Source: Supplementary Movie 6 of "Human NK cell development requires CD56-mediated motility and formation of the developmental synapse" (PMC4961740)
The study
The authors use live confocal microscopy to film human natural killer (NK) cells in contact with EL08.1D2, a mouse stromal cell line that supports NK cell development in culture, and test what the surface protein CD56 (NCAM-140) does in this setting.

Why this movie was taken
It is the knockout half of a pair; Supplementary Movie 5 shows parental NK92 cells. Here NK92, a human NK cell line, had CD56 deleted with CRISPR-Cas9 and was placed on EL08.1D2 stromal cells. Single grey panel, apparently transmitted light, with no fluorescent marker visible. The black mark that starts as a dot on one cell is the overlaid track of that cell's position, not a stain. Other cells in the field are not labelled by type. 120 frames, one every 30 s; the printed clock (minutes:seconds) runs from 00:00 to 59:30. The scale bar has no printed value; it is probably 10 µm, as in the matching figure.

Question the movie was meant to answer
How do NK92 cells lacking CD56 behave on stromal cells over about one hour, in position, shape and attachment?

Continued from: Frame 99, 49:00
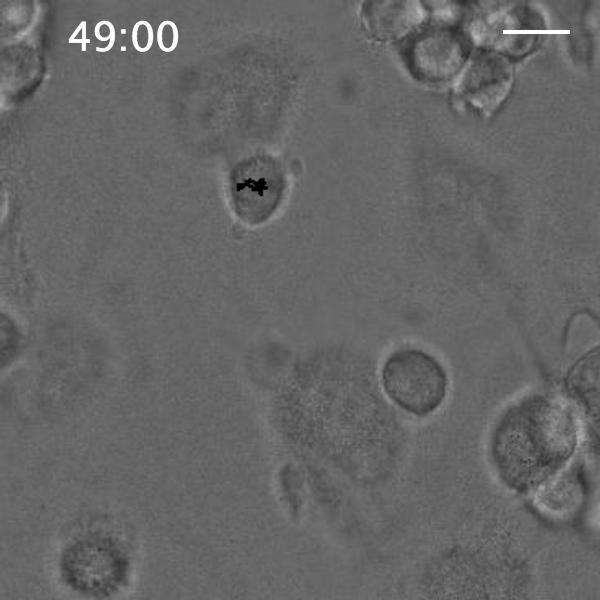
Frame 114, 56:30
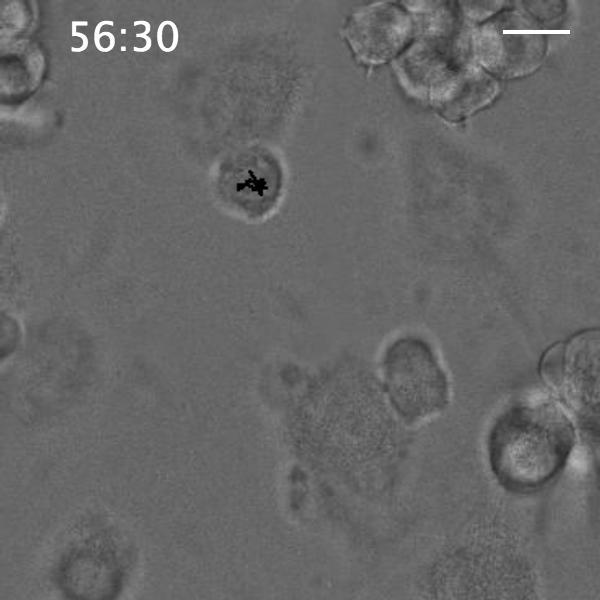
The tracked knockout cell still breaks symmetry and loses it without travelling. It is compact by 50:00, with only a spike at 51:30. By 54:00 it has a tapered body and a thin tip 3–4 µm long (if the bar is 10 µm), and by 55:00 it is pointed at both ends. Within 90 s it rounds again, its centre only 1–2 µm from its 49:00 position. Opposing points suggest competing actin sites or threads still tethered at both ends; contraction probably resolves them.

The small neighbour tapers by 50:00, turns angular with brief spikes, then stretches to an oval about 12 µm long at 56:30, its centre nearly unmoved.

In the lower clump, the cell beneath the large one disappears from view by 51:00, just as the large cell takes on one round outline with a pale centre. It may have rounded above the focal plane, or the neighbour may have slid over or under it; by 56:30 a second pale patch lies inside the outline, which favours stacked cells. The movie does not show engulfment and cannot exclude it. The clear lobe is absorbed and another has swelled on a different flank by 56:30, again like blebbing.

Beside the right-hand upper clump, a probable NK92 cell stretches into a spindle about 12 µm long at 52:30, separated from the nearest cells by a visible gap. It then rounds against the clump and draws back by 55:00, so it can polarise but does not depart. Other clump cells bulge and rearrange.

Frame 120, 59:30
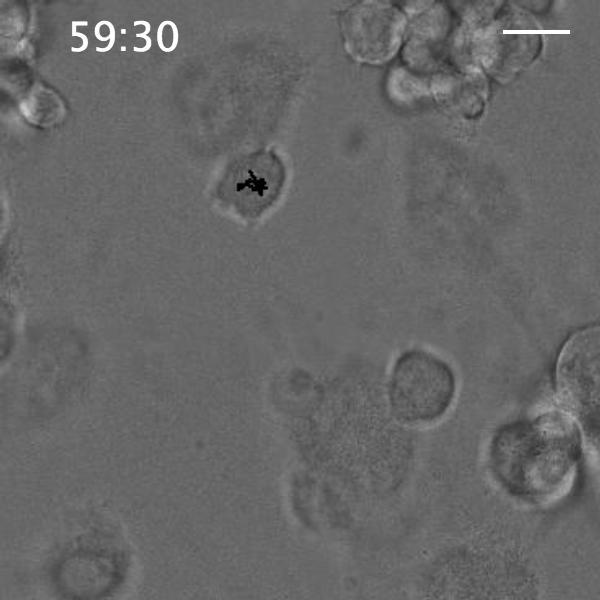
The tracked knockout cell ends the hour as it began, with an active cortex but no lasting travel. From its rounded state it holds a blunt, blurred lobe on the flank facing the left-hand clump from about 57:00, adds a thin, ragged fringe on the flank away from the faint upper body at 58:30, then by 59:30 pushes a short corner on the opposite flank, while its centre moves less than about 1 µm. Its whole track spans only about 5 µm (if the bar is 10 µm), less than a cell diameter, though it missed the brief advance near 34:00. Protrusion and contraction therefore work; what fails is holding one axis with productive grip and release. Attributing that to CD56 loss needs the parental movie.

The small neighbour's oval becomes angular by 57:30, then rounds, shifting about 1–2 µm.

In the lower clump, the clear lobe merges into its cell by 58:00, again bleb-like, and rounded profiles still overlap the large cell, probably neighbours above or below. A small body, probably a cell lobe, rounds up beside the left-hand upper clump, still attached.

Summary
NK92 cells normally crawl by pairing actin-driven protrusion with rear contraction and short-lived grip. The tracked CD56-knockout cell keeps making protrusions but seldom turns them into movement of its body. It starts nearly round with fine spikes (00:00), then repeatedly extends spikes, sheets and lobes and takes them back. One folds onto the body by 08:00, a rounded lobe stands out at 22:00, and a process reaches 9–10 µm at 23:00, if the bar is 10 µm, while a blurred extension persists on the opposite flank. Around 32:00–34:00 granular cytoplasm follows a thick process and the rear draws in, a brief polarised advance that reverses by 37:00. A second axis, roughly at right angles, forms by 40:00 and is gone by 44:00. At 59:30 the cell is compact, 1–2 µm from its start. Protrusion and contraction therefore both work; stable polarity, productive grip or release of old attachments probably fails. The small neighbour, probably NK92, also alternates between tapered and round with little net movement. Clump cells reshape and rearrange; one stretches clear of its neighbours at 52:30 but draws back.

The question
The movie answers this partly. Position: the tracked cell stays within about a cell diameter; its outline centre strays at most about 6 µm, near 34:30, and its drawn track, which missed that excursion, spans about 5 µm. Shape: it is mostly rounded but never inactive, changing flank and axis repeatedly (08:00, 22:00, 34:00, 59:30). Attachment: the cell remains in place, but transmitted light cannot show its adhesions, so firm anchorage and poor traction remain possible. In Movie 5, printed with a bar of the same length, the tracked parental cell is elongated from the start. Its track reaches nearly 50 µm from its origin if that bar is also 10 µm, mostly in the first 25 minutes, before it lingers beside a stromal cell. The contrast fits loss of travel without CD56, but another round parental-culture cell, of unmarked type, stays put from about 13:00 to the end. In other work, unmodified primary NK cells on this stroma averaged about 1 µm/min and were arrested for almost half the time (PMC13564093). One tracked cell per condition is therefore a small sample; many cells and a CD56 rescue are needed.

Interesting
First, long processes sweep sideways and collapse without moving the body (06:30–08:00, 22:00–24:30). Their tips may lack grip or lie above the stroma. Polarity may also fail from within: knockout NK92 cells still formed conjugates with target cells but failed to move the microtubule-organising centre to the contact, and had less phosphorylated Pyk2 (PMC7358009). I am moderately sure of the weak coupling, less of its cause. Traction-force imaging with labelled actin and paxillin, plus z-stacks, would test this.

Second, the cell reverses after its best advance and returns near its start (34:00–37:00), with a blurred lobe at its rear at 36:00. Attachments left behind may pull it back; losing the front could also do it. Anchored cells that keep protruding are known: CD34+ progenitors stayed on single EL08.1D2 cells for over an hour with little translocation, and blocking CXCR4 made progenitors and NK cells move more (PMC13564093). I am sure of the return, unsure of tethering. Interference reflection could reveal tethers, laser cutting could test their tension, and CXCR4 blockade would ask whether knockout cells can be freed.

Third, upper-clump cells reshape for an hour without a clear departure; even the separate-looking spindle at 52:30 returns by 55:00. If they are knockout NK92, CD56 is dispensable for clumping; integrins such as LFA-1 or other adhesion molecules may hold them. Confidence is low, because cell identity is unmarked and some cells leave focus or the field. Labelled knockout and parental cells with LFA-1 blockade would test it.

